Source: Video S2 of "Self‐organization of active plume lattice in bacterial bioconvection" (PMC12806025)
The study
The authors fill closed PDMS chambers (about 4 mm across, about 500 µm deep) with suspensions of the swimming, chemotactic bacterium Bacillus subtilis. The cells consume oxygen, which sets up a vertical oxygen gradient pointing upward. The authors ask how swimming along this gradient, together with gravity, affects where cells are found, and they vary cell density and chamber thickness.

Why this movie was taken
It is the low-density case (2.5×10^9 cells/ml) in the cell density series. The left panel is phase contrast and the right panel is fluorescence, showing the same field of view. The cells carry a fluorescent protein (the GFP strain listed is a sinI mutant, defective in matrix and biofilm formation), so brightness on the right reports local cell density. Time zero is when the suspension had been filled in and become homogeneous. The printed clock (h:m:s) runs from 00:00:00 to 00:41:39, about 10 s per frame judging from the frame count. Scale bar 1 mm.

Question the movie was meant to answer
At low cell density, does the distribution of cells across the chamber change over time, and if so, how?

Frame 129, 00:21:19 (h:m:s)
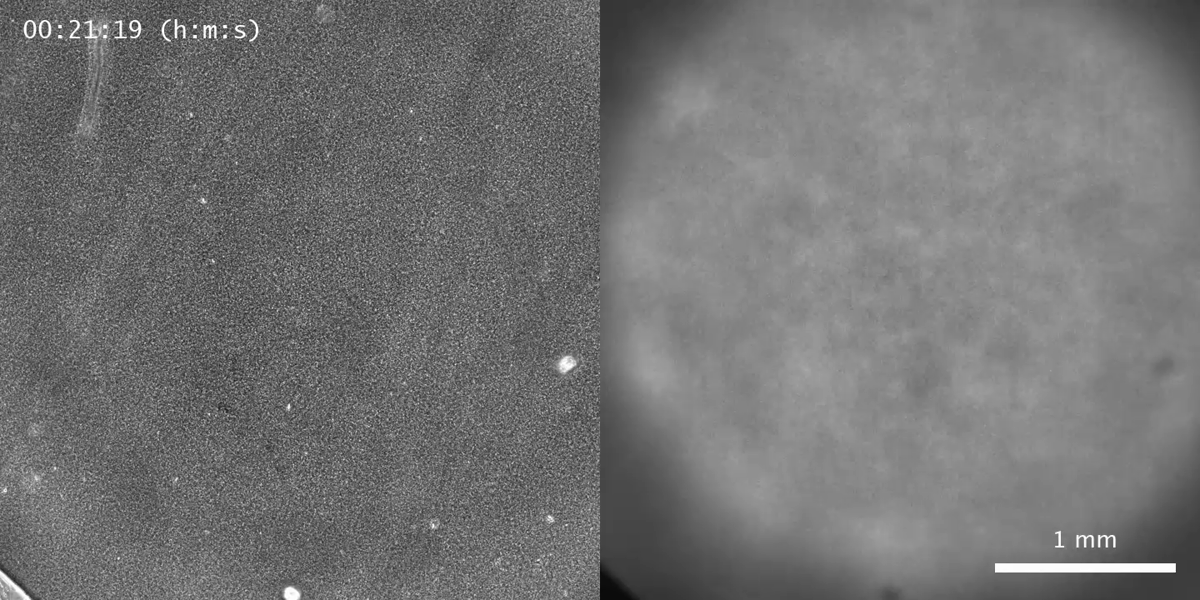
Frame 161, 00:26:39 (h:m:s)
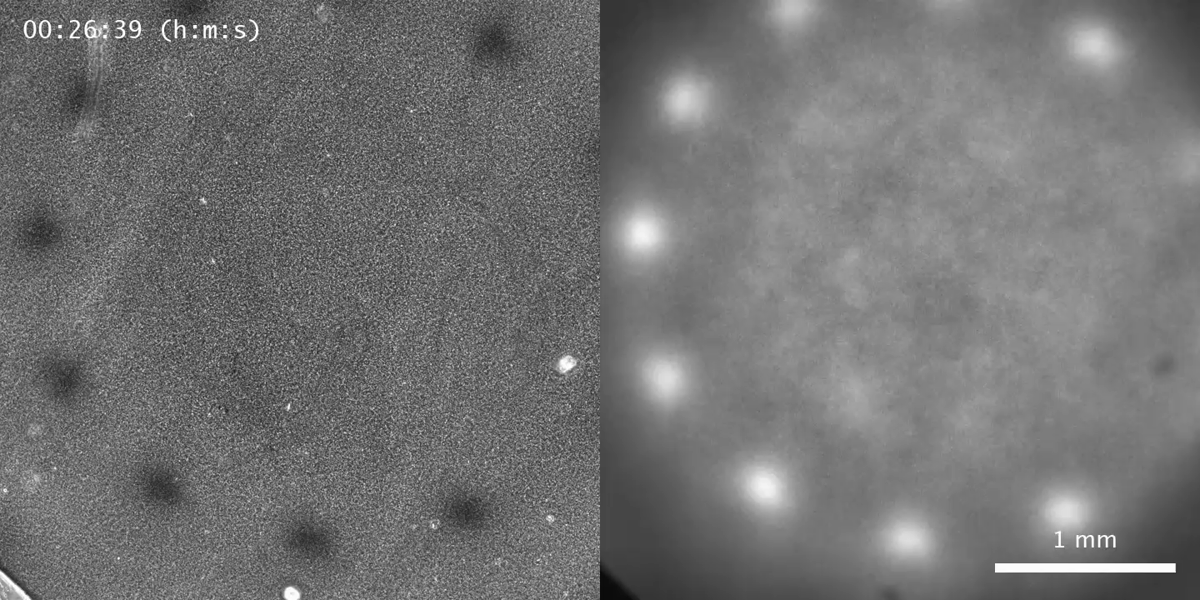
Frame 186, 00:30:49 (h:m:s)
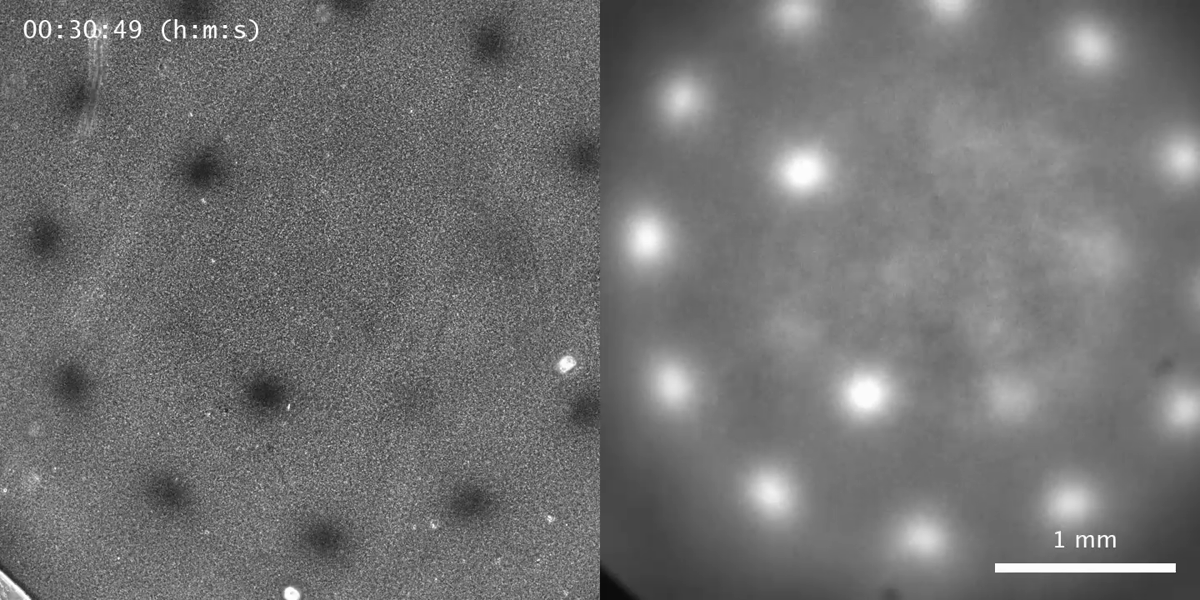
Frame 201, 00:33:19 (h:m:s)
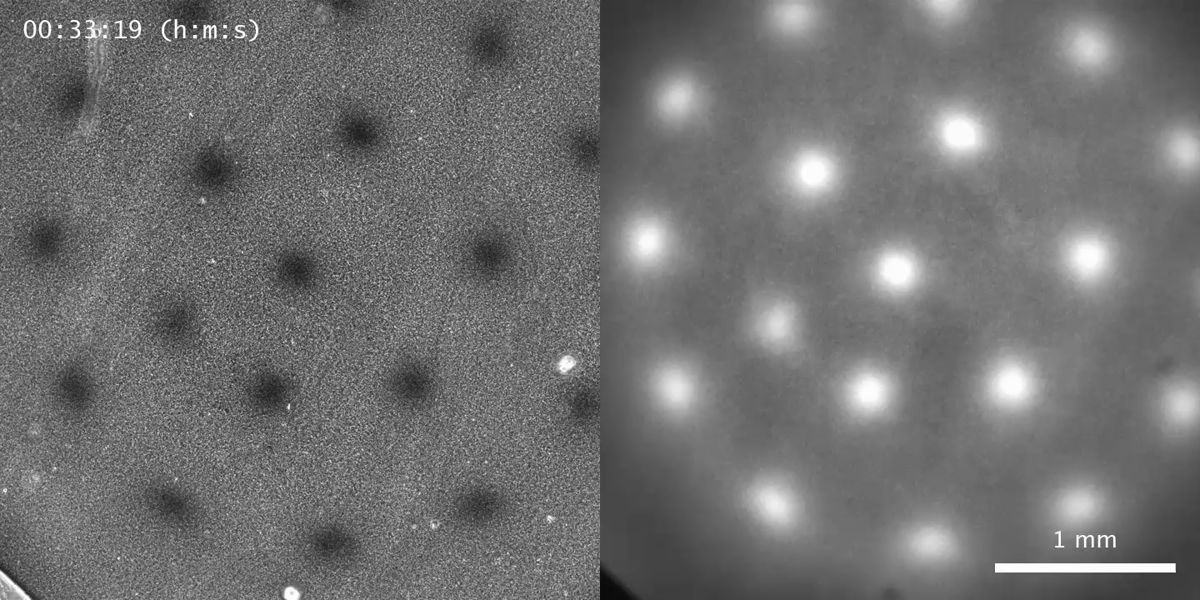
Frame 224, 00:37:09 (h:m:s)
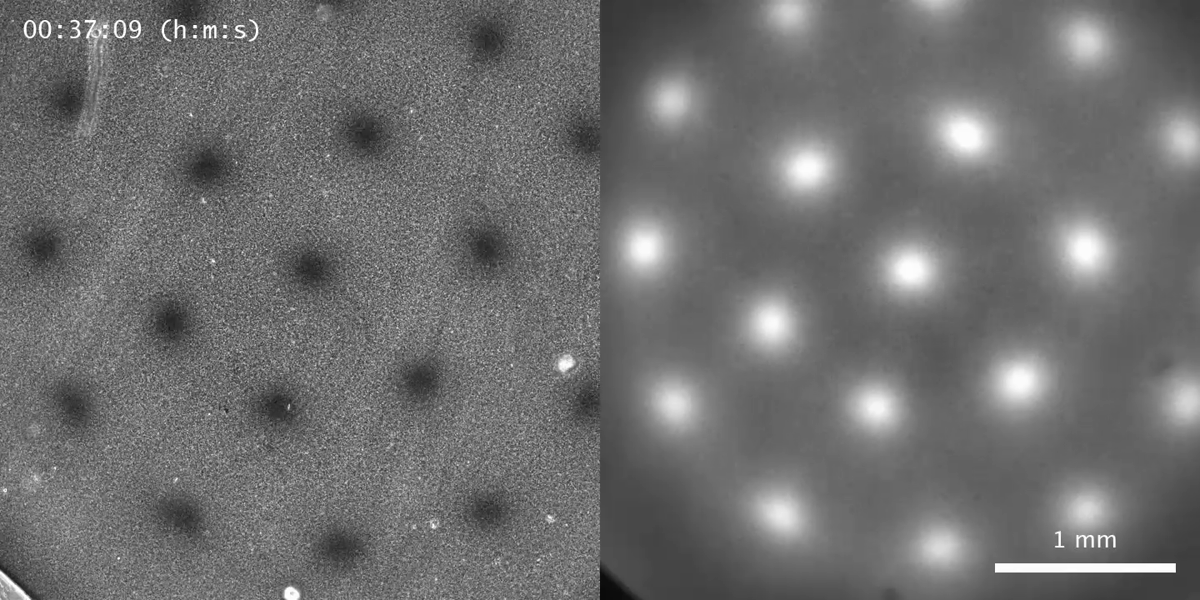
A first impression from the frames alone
Fully developed plumes coexist for minutes with an unpatterned interior, then appear one at a time. Seen: from about 24:00 to 28:00 strong, compact outer clusters sit beside an interior with only weak mottling. Inner clusters then switch on singly or in pairs, each from a faint patch to a compact core in about a minute, while nearby interior remains diffuse. Established: an instability just above threshold in a uniform layer would be expected to grow everywhere at small amplitude, whereas a subcritical one allows localised states and needs a finite disturbance. Inference: onset here may be nucleation-like, so there could be hysteresis, with plumes surviving at a density too low to start them. A spatially varying growth rate (oxygen, depth, light) is the plain alternative.

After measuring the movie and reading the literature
Bacterial plumes form near rim, then middle
In one thin chamber of swimming bacteria, ten sinking plumes of cells formed near the rim before seven formed in the middle, about six minutes separating the first of each, and the middle ones switched on at different moments that overlapped in time.

The claim that inner plumes nucleate, with hysteresis, is untested: nothing here lowers the drive or plants a seed, and there is one chamber. The growth test I could run gave a split answer.

What is seen is sound. Swimming Bacillus gather upward and sink in plumes. Ten near the rim reach half strength between 22.2 and 28.3 min and seven in the middle between 28.3 and 33.2 min. While early rim plumes are strong, all seven inner sites are still near the noise, and phase contrast gives the same times to one frame at 17 of 17 sites. Bleaching and display effects are thus excluded.

Two parts of the description need narrowing. The inner plumes do not come strictly one by one: every rise overlaps another and up to four run together. And the middle is not blank: mottle near the plume spacing strengthens about 1.6 to 2 times before any inner plume, and lasts longer, while fine texture hardly changes. That suits a layer slowly nearing ordinary instability.

A faint band of extra cells near the wall precedes the rim spots, and a second band follows further in. The wall clearly leads; whether through oxygen, flow or depth is not shown. Position predicts rim against middle (76% of variance, leave-one-out) but nothing among the seven inner plumes (permutation p 0.85), nor does their order follow their rim neighbours. Chance is the simplest reading; seven sites cannot exclude a finer fixed map.

Does growth speed up as a plume strengthens? In the core, yes: 15 of 17 sites exceed a rate-matched saturating model with the movie's own noise. Counting cells over a wider disc, only 7 of 17 do, 5 of 7 inside and 2 of 10 outside. Much of the acceleration may therefore be sharpening of the core. Later plumes also grow faster across all sites (rho 0.68), as a rising drive would give. Accelerating growth would in any case be needed for nucleation without proving it. I also drop the idea that spacing reveals the birth order, since a random order gives the same distances.

The dense movie starts with plumes everywhere and is no test. The paper's Fig. 4D pictures the rim-only state at 25 min, though the text read does not discuss it. Euglena spots become localised by gathering instead. What remains is a modest, measured case of rim-first onset in bacteria. Lowering the drive once the ring stands would decide the stronger claim.

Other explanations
(1) Growth rate fixed by place alone (about 20%). For: position fit above. Against: no predictive value among 7 inner sites. A finer, non-smooth map would fit and was not testable.
(2) Subcritical, bistable nucleation with hysteresis (about 10%). For: in the plume core, log-growth rate rises with time faster than the 95% bound of a rate-matched cubic saturating model with the movie's noise at 6 of 7 inner and 9 of 10 outer sites. Against: with a wider disc only 5 of 7 inner and 2 of 10 outer exceed it, 7 of 17 in all, so much of the acceleration can be core sharpening; mottle strengthens first; no lasting seed marks five later inner sites before about frame 140 (mean z near 0 or negative).
(3) Drive rising with time: inner, later plumes are faster than outer ones (rate versus half-time, all sites, rho 0.68, p 0.002), which fits a rising drive; within groups the trend is not significant (0.29 and 0.22), and the across-site slope (0.03 inner) is smaller than the within-core slope (0.24 per min squared). A common ramp alone is therefore doubtful, and a local ramp is untested. It probably contributes to the wait before onset.
(4) Imaging artefact: rejected, phase contrast agrees.

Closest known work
Nearest: PMC12806025 (source, opened). Same movie; Fig. 4D pictures the rim-only state. Left as new: the measured times, the rim band before the spots, the early interior mottle and the unpredictable inner timing. PMC10063821 (Euglena, opened by passages): convection spots localised under light from below, but they form almost everywhere and then gather; light driven; the passages read do not test hysteresis. PMC7419309 (magnetotactic bacteria, opened by passages): plumes from a uniform state, wavelength grows to a plateau; no passage matched onset, threshold, nucleation or hysteresis. PMC5199022 (Euglena flux in light gradients): title and opening only. From memory, untested: weakly nonlinear theory of hexagonal convection and bacterial bioconvection, and wall-first onset in convection; nine searches did not return them.

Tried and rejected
Withdrawn after checking: "inner plumes choose free places one spacing from existing plumes": observed mean distance 0.78 mm, random birth order 0.75-0.85 mm, so this says nothing about order. "Self-reinforcing growth" as a firm claim: weakened by the wide disc. "One at a time": up to four rise together. Found nothing: inner timing versus adjacent outer plumes (rho -0.03, n=6); mottle as predictor before about frame 140. Not used: growth below contrast 0.08, where inner rates run the other way (1.12 falling to 0.55-0.59 per min), probably noise crossings. A first ring centre spoiled by a false corner site (residual 40 px) was redone (7.5 px). A Swift-Hohenberg model lit the centre first with my edge forcing; it did not reproduce the movie. Falling density between plumes is redistribution plus bleaching, not a lowered drive.

